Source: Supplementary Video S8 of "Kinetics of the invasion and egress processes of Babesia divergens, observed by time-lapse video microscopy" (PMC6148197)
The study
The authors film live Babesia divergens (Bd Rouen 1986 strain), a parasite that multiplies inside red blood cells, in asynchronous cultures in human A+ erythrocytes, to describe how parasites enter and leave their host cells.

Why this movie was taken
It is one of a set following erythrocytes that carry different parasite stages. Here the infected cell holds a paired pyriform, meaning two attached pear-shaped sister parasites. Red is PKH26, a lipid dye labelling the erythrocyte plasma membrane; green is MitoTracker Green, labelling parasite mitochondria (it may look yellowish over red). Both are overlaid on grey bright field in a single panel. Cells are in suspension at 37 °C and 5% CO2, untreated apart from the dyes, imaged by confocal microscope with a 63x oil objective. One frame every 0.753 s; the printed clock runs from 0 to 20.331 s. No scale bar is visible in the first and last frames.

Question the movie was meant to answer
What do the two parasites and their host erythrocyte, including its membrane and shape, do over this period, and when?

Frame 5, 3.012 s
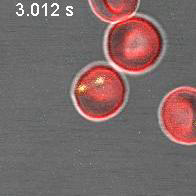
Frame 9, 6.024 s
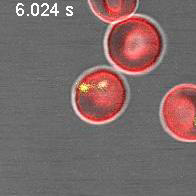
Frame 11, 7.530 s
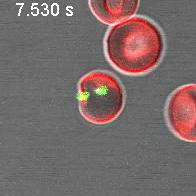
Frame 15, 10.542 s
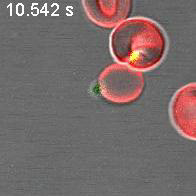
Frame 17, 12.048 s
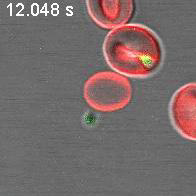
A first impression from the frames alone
The host's rounding fits swelling to a near-lytic sphere, not only a change of shape. Frames: the host goes from a wide, near-circular outline at 6.024 s to a smaller circle about 15% narrower by 9.036 s. Its central PKH26 pattern is gone, and its interior lightens only over the following frames. Established: a typical human erythrocyte, about 7.8 µm across with about 135 µm² of membrane and about 90 fL of contents, would round to a sphere about 29% narrower if volume were fixed, but only about 16% narrower if membrane area were fixed. Inference: the observed shrinkage is near the fixed-area value, so the host may take in much water within about 1.5 s and approach its largest possible volume before most haemoglobin leaves. That is probably too fast for a slow ion leak. It suggests a large early opening, perhaps the first exit hole, with inflow driven by haemoglobin's osmotic pressure. The notes report the 15% but don't draw this out.

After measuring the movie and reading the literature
Infected red cell loses dimple before parasite exit
In four of five scoreable films, a red blood cell carrying Babesia parasites lost its central dimple before any parasite was seen outside and then became narrower and rounder, which could mean a leaky cell taking in water, but cell volume was never measured and contents may already be escaping as it narrows.

Volume, membrane area and permeability were not measured in any movie, so swelling is an inference here.

What is seen is a sudden change in the host erythrocyte as two Babesia divergens parasites leave. In S8 its rim narrows from 52.1 px at 6.02 s to 46.3 px at 9.04 s, 11% (14% from the first frame), and becomes circular; the touching uninfected cell does not change. The central membrane signal that marks the dimple collapses from 75 to 11 between 6.78 and 7.53 s, while the interior is at its darkest and the first parasite is at the rim but not outside.

I followed one cell in each of five other movies. The dimple went before any parasite was seen outside in four of five scoreable cells (S8, S6, S11, S13). S3 is ambiguous, since a parasite already sits in a notch at the rim. Narrowing of at least 11% occurred in four of six; S3 narrowed 3-4%, and the S2 host was already small and dimple-free and barely changed.

Geometry leans towards swelling. Typical discs rounded at fixed membrane area should narrow by about 10-22%, at fixed volume by 24-34%; S8, S13 and S11 fit the first range. But a slice below the equator could read 16-28% too narrow, S6 reached 25%, and the source's mean diameters do not describe possible spheres for ordinary cells. The agreement with 16% is weak evidence.

The statement that this happens before most haemoglobin leaves is also weaker than it looked. Mean bright-field contrast is still 69% of its peak when S8 becomes circular, and about 80% in S11. Multiplied by the shrinking area, however, it has already fallen 39% and 46%. Bright-field contrast is not absorbance, so content loss during narrowing is neither shown nor excluded. A completed first exit is an unlikely trigger; a hole opening under the pressing parasite remains possible.

The source paper reports smaller diameter and lower optical density and calls it contraction; Fig. 4c shows this cell. The nearest paper, PMC12872469, already describes rounding seconds before escape in B. divergens, attributes it to permeabilisation, and sees a round, narrower, leaky host even when parasites cannot escape. Electroporated red cells swell, then empty in about 1.5 s while contracting.

What is left is modest: a geometric argument, and the dimple's loss before visible exit, in a few cells. I give swelling about 40-45%. Volumetric imaging with an impermeant dye and an osmotic protectant would decide.

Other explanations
1. Rounding with little or no volume gain (cytoskeletal failure, membrane folded, lost or pulled in), about 30%. For: parasites indent the membrane; volume is not fixed by one diameter. Against: about 22-24% of area must disappear and no vesicles are visible.
2. Slice position sets the percentage, so its match to 16% is chance, about 20% as the main explanation and likely a contributor. For: one fixed plane, thick oblique rims late in S6 and S8, dark halo after rounding. Against: it does not explain dimple loss beside a stable neighbour.
3. Contraction with expulsion of contents, the source paper's wording; may overlap any of the above. For: area-integrated contrast falls during narrowing in 4 of 5 cells, and PMC10097772 describes hemolytic contraction. Against: dimple loss comes first.
4. Inflow through a completed first exit hole driven by haemoglobin, under 10%: dimple loss precedes visible exit in 4 of 5. A partial hole at the pressed rim stays open.
5. Drift or whole-field focus: unlikely, the S8 neighbour is unchanged.

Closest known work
Nearest: PMC12872469 (opened, passages read), B. divergens induced egress. After deformation the RBC 'rounds up' (2.6 +/- 3 s, n = 17), 'RBC permeabilization probably causes rounding', escape 1 +/- 2.4 s after permeabilization; cytochalasin-D-treated parasites still give a round, reduced-diameter, phalloidin-permeable host without escaping. Same: organism, rounding, narrowing, seconds timing, permeabilisation before exit. Left as new: only the fixed-area/volume argument and dimple loss relative to fading in spontaneous egress.
PMC10002801 (opened, passages): preprint of the same.
PMC10097772 (opened, passages): electroporated human RBCs swell to spherocytes near 160 fL, then lose Hb in about 1-1.5 s while contracting; no parasite.
PMC5824807 (opened, passages): host swelling begins P. berghei gametocyte egress; other parasite, slower.
PMC6148197 (source, opened): narrowing and optical density only.
PMC6368063: could not be opened.

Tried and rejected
First automatic fits for S6, S13 and early S11 found wrong edges; refitted with overlays checked. S2 was measured in its separate channels: 47.6 to about 46 px through exit against a neighbour of 63 px, so no narrowing was caught; whether it rounded earlier or was a small cell is unknown. Total red signal in S8 halves, but depends on the slice and was not used as membrane area. Absolute sizes gave impossible ordinary-cell spheres, so ratios were used. My first claim that the cell rounds 'mostly before emptying' was withdrawn after multiplying contrast by area. The late S8 ellipse was not taken as volume loss. Failed neighbour fits (f17, f26, f28) were ignored.

